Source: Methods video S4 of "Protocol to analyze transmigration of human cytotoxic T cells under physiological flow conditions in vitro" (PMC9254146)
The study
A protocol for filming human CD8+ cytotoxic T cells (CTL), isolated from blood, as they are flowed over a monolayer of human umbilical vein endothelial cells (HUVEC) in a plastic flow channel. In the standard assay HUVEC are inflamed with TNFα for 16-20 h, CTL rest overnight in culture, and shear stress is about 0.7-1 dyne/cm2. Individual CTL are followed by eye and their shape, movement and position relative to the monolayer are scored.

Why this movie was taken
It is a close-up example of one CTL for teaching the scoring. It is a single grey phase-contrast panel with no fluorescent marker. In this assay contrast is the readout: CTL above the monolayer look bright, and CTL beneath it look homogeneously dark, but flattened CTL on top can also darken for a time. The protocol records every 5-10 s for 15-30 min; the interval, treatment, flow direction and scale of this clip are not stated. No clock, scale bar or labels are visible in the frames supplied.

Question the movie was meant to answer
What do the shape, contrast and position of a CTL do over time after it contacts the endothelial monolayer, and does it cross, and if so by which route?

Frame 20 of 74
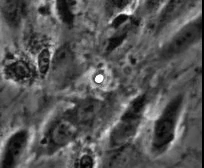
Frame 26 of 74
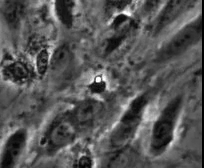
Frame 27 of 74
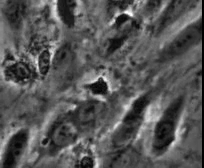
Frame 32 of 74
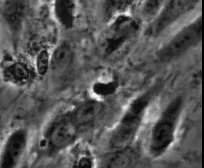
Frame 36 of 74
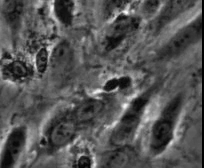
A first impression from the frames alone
The last bright part shrinks to a speck, regrows into a knob, then vanishes, all at one fixed point. Frames show the bright centre falling from large (20) to small (21) to a speck (23), enlarging again to a discrete round knob (26), and being lost at 27, with almost no change of position. A simple one-way passage, or simple flattening on top, should lose brightness steadily. Regrowth at the same point suggests (inference) that contents were pushed back into the part still above the sheet before the final passage, for example a stalled stiff nucleus or a pulse of rear contraction. A uropod that re-forms on top is the main alternative. The protocol's bright-above, dark-below scoring does not describe this intermediate stage.

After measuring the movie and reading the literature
T cell's bright cap returns briefly before crossing
In one killer T cell that darkens as it goes under the vessel lining, the bright centre shrinks, grows back into a small round knob at the same spot and then disappears; the cause is untested, but the simplest reading is that the part still on top flattens and then rounds up as it drains.

What cannot be settled comes first. The movie has no depth information and no nuclear dye, so whether anything moves back up through the lining is untested. The change in brightness itself is real.

A killer T cell that has stopped on the vessel lining looks bright while domed on top and dark once underneath. Here the change is not one-way. The bright core shrinks from 50 to 17 to 0 px2 over frames 20-22, grows back to 4, 18 and 18 px2 in frames 23, 24 and 26, and is gone at 27, with its centre moving less than one pixel. Landmarks and focus do not follow it. The minimum is one exposure earlier than the first reader stated.

A dark lobe north of the core reaches 169 px2 and falls to 12, while one to the south grows from 34 to 126. The south lobe continues as the dark cell that crawls away. My reading, by inference, is that the cell spreads on top, then the spread part rounds up and drains through a fixed point, thick enough for a moment to look bright again. Total dark area does fall, from 202 to 99, as the core returns, so push-back is unlikely rather than excluded.

The reader argued that flattening on top should darken a cell steadily. In movie S10, where the authors say no cell crossed, the one cell I measured goes from 46 bright pixels to none and back to 56 at the same point. Regrowth alone therefore does not show push-back, and the dark rosette of frames 22-23 is not by itself proof of crossing.

In movie S1, 3 of about 16 crossings reviewed by eye brighten again before the final loss (cells 5, 17 and 35), so most do not clearly show it. In all three the dark area falls during regrowth, unlike the growing south lobe here. Cell 5 nearly loses its dark lobe before a second, successful attempt, and cell 37 returns to a bright cell on top. These could be backward steps or simple un-flattening. The mmc3 window count did not pick up the re-brightening seen there by eye.

The source paper has the ingredients: S4 is its transcellular example, spreading is quickly followed by rounding, and flat cells on top can turn bright again. It does not describe this sequence within one crossing. Myosin-driven passage of the nucleus and the hourglass shape are established elsewhere. The companion paper could not be read.

I score this as a modest case of known shape changes, useful as a scoring caution. Fast z-stacks with nuclear and membrane dyes would decide it.

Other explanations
1. Contents pushed back up (for example a stalled nucleus): about 18%, not excluded. For: in mmc1, cell 5 returns from 13 to 55 px with dark area 73 to 1 before a later crossing, and cell 37 from 0 to 56 px with dark area 116 to 0; these may be backward steps or only un-flattening. Against in this cell: the south lobe, which continues as the later dark cell, grows at every exposure of the regrowth. No nuclear marker, so the nucleus part is untested.
2. Rear contraction or a uropod re-forming on top: about 12%, and it overlaps with the best explanation, since both are rounding of the remnant. For: rimmed knob in f26; myosin IIA accumulates behind the nucleus in T-cell TEM (PMC3777879). Not tested here.
3. Whole cell on top until f26, then a fast crossing: about 8%. For: mmc10's dark rosette with a bright speck looks like f22-23. Against: two lobes on opposite sides of a fixed core, the south one continuous with the dark cell from f27.
4. Focus, drift or display artefact: under 2%.

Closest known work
Nearest: PMC9254146 (opened): spreading then rounding in transcellular CTL, and dark-to-bright return in untransmigrated cells. Left as new: the bright remnant shrinking, regrowing and vanishing at one point within a single crossing.
PMC3777879 (opened, passages): activated T cells under flow in phase contrast; TEM scored as loss of the bright ring with stepwise darkening; myosin IIA behind the nucleus, and knockout cells put protrusions under while the body stays bright on top. Same split state; the passages read do not describe regrowth.
PMC6581778 (opened, passages): hourglass shape in TEM with re-expansion beyond the opening, in vivo; no brightness readout.
PMC8121105 (opened, passages): phase contrast plus junction label for the route; no such stage in the passages read.
PMC5810271 (opened, passages): interference imaging of T cells under endothelium; a method that could place the lobes.
PMC8437435, PMC8039384, PMC4657048: search entries only, not opened.

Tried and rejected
Focus, drift and display changes. Repeated frames: 24 and 25 are one exposure. The reader's premise that flattening on top darkens steadily: contradicted by mmc10.
Measurements that failed or went against me: automatic blob linking in mmc1 latches onto halos beside dark cells, so only fixed-window areas and by-eye review were used; cell 17 has only the linked values. The mmc3 window count is dominated by bright background and does not show the re-brightening seen by eye, so mmc3 is weak support. The dark area falls during regrowth in all 3 mmc1 repeats. Cells 11 and 21 in mmc1 were left out as ambiguous. mmc9 was seen only as an overview. The count of about 16 is one person's reading of the top 40 candidates, not blinded.

